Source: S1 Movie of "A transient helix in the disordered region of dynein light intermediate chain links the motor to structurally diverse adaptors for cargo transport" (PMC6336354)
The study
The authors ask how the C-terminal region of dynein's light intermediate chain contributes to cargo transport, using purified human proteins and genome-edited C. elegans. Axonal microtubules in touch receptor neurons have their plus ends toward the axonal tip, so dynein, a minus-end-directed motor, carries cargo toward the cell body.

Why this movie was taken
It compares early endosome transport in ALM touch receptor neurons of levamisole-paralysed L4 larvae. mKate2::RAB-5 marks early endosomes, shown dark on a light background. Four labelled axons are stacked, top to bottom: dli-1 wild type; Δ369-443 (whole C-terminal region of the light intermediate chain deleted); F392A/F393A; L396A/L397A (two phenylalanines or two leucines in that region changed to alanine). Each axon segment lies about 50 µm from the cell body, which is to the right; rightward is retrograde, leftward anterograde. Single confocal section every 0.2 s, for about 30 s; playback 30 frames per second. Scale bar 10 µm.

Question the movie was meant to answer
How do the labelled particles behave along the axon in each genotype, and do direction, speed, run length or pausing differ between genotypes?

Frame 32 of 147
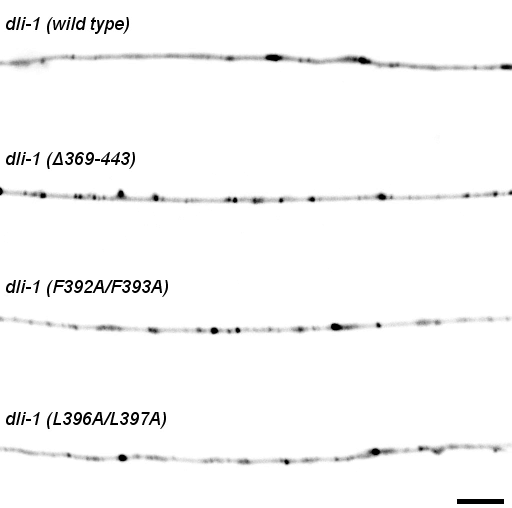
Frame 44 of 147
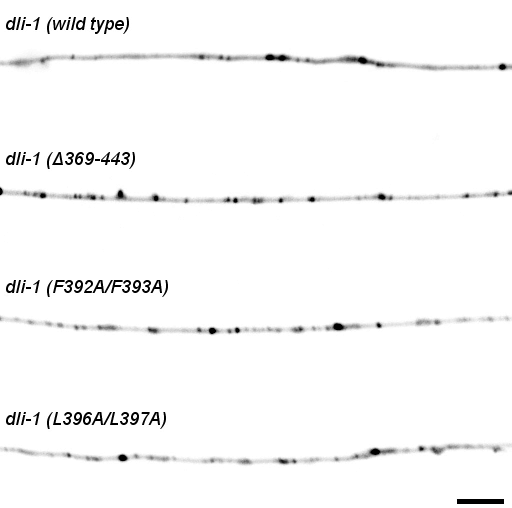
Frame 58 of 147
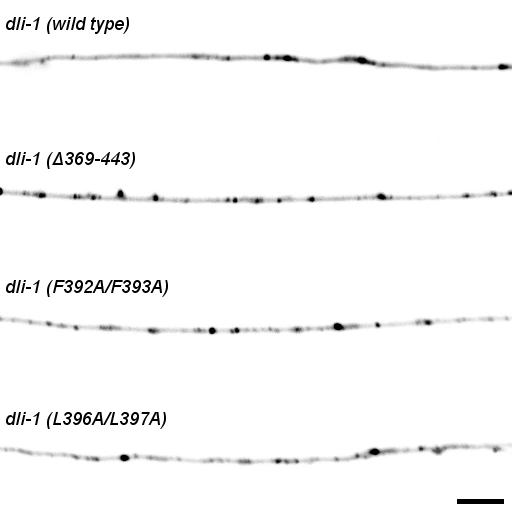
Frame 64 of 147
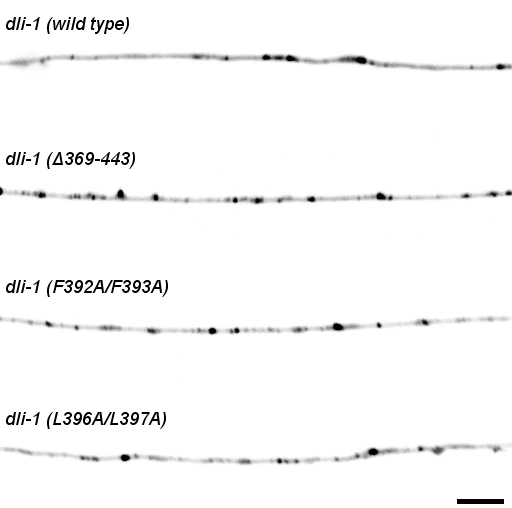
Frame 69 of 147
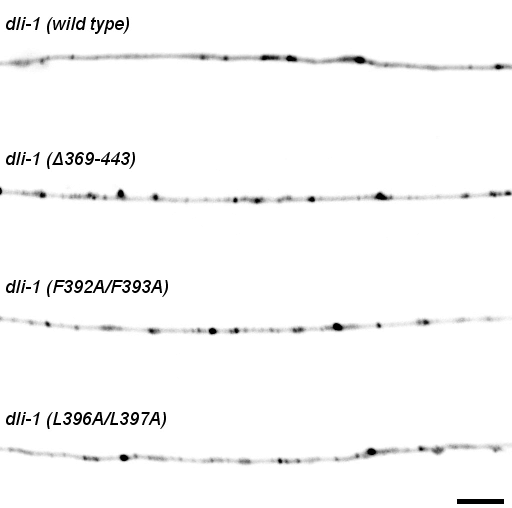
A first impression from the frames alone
One large carrier elongates, becomes two units, then three, and the middle piece returns to its former partner before separating again. Seen: the carrier lengthens around frames 30-38 and resolves into two bodies by frame 42. The bodies diverge with signal still between them (frames 55-71), and by frame 76 there are three separate puncta. The middle piece comes off the cell-body-side unit, reaches the tip-side unit, then stays behind when that unit leaves. Inference: opposing motors may stretch an endosome into a tubule that breaks into beads, with the middle fragment captured by either side. A cluster of touching endosomes swapping places would look the same at this resolution. If it is fission, it shows motors dividing an axonal early endosome within seconds.

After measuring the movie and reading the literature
Bright endosome blob in axon pulls apart, regroups
In one normal worm axon, one bright, elongated blob of early-endosome marker lengthens and comes apart into three bright spots within about ten seconds; whether this is a cluster of endosomes regrouping or one endosome being divided cannot be told from this movie.

The tests that would tell division of one endosome from dispersal of a group cannot be run: there is no second membrane or luminal marker, no unsaturated data and no motor perturbation, and fits before the split were indecisive. What follows rests on one carrier in one wild-type axon.

Seen: a bright RAB-5 carrier near the middle of the axon segment lengthens, resolves into two bodies at frame 40, and by frames 74-76 three spots stand apart. The bodies part at about 0.75 µm/s, over 22 pixels against 1-1.5 pixels of drift; no frames repeat.

The first reader's account needs three corrections. Lengthening starts around frames 19-25. The material between the bodies is two dim strands, one beside each body. They return together at roughly 1 µm/s, blend with the tip-side body at frames 68-72, and when that body leaves it is about 30% dimmer on display while the middle spot is brighter. The middle spot is therefore regrouped material.

The core is saturated, so raw brightness is no guide to how much marker is present. A clip-aware fit gives similar totals before and after, 23,700-25,900 and 26,700-27,300. Packing the later spots into about 1.7 µm and clipping them reproduces the early carrier's length, height and saturation; packing them at a point does not. So the early carrier was already extended and can supply all three spots. This holds for a packed group and equally for one long endosome. Against treating its shape as special, it is longer than 6 of 8 other large carriers, equal to one and shorter than one.

Inferred: I favour a group of carriers whose members move in opposite directions and change neighbours, about 60%. Unrelated tracks meet in one bright spot and part in the same axon (one crossing examined), and smaller tracks divide and rejoin. Division of one endosome stays at about 30%, supported by gradual lengthening, residual signal between bodies and a continuous smear at frames 70-72. That motors cause it is untested.

The paper does not report or plot this. Fig 6F wild type is a different axon, and Fig 6, Fig 7, S8 Fig and Methods score single-particle motion, not splitting. The nearest known work describes early endosomes elongating under apparent opposing forces in Dictyostelium and HeLa cells; kinesin-1 is needed for early-endosome tubule scission in dendritic cells. If this is fission, the axon in a living animal and the partner change are what is left as new.

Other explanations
(1) Fission of one elongated endosome, possibly stretched by opposing motors, with a fragment changing partner: about 30%. For: gradual lengthening, opposite movement at 0.3-1.3 µm/s, residual signal between units, smear at f70-72, conserved clip-aware total; known in other cells. Against: no membrane or luminal marker, two dim strands rather than one thinning neck. Motor cause is untested: no motor was perturbed in this axon. 
(2) Mixed, a group in which one member also tubulates or divides, perhaps at f68-74: about 8%; not separable with this marker. 
(3) Artefact as the whole event: about 2%. Drift is 1-1.5 px, no repeated frames, other axons do not move with it. Clipping does hide structure: in simulation it alone changes summed brightness of the same material from about 15,400 to 21,500. Focus was not independently measured in this single section.

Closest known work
Nearest opened: PMC4071412 (passages), review stating that early endosomes in Dictyostelium and HeLa cells pause and elongate intermittently as if under opposing forces before reversing; cites Soppina et al. 2009 PNAS (title: tug-of-war regulates transport and fission of endosomes), not found in the search and not read. Same: lengthening of an early endosome with opposed movement. Left as new, if fission is real: an example in an axon of a living animal, and a fragment changing partner. 
PMC7156633 (passages): kinesin-1 and microtubules needed for scission of early-endosome tubules in dendritic cells; perturbation present, other cell type. 
PMC4021352 (passages): motors, longitudinal tension and carrier morphology, ER-to-Golgi, mammalian cells. 
PMC9845747 (passages): review of motors, fission, fusion, tug-of-war. 
PMC9359993 (passages): Rab5 vesicles kiss-and-run on sorting endosomes, C. elegans and mammalian cells; resembles partner changing, not axonal in passages read. 
PMC6385319 (passages): bidirectional Rab5 endosomes in hippocampal axons; no splitting in passages found.

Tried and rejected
Crop at wrong height gave blank frames, redone in checks. Spot, ellipse and rod fits for multiplicity before f30: indecisive, best model changes with frame. Raw clipped intensity as signal balance: rejected, replaced by clip-aware fits and a packing simulation, which support conserved signal but do not separate cluster from single endosome. The earlier statement that the carrier is longer than most others is narrowed to 6 of 8, with one equal and one longer. Drift as cause: rejected. S2 Movie as control: unsuitable. Genotype comparison: one axon each, no claim. All ten literature searches were used; they cover openly licensed titles and abstracts only.

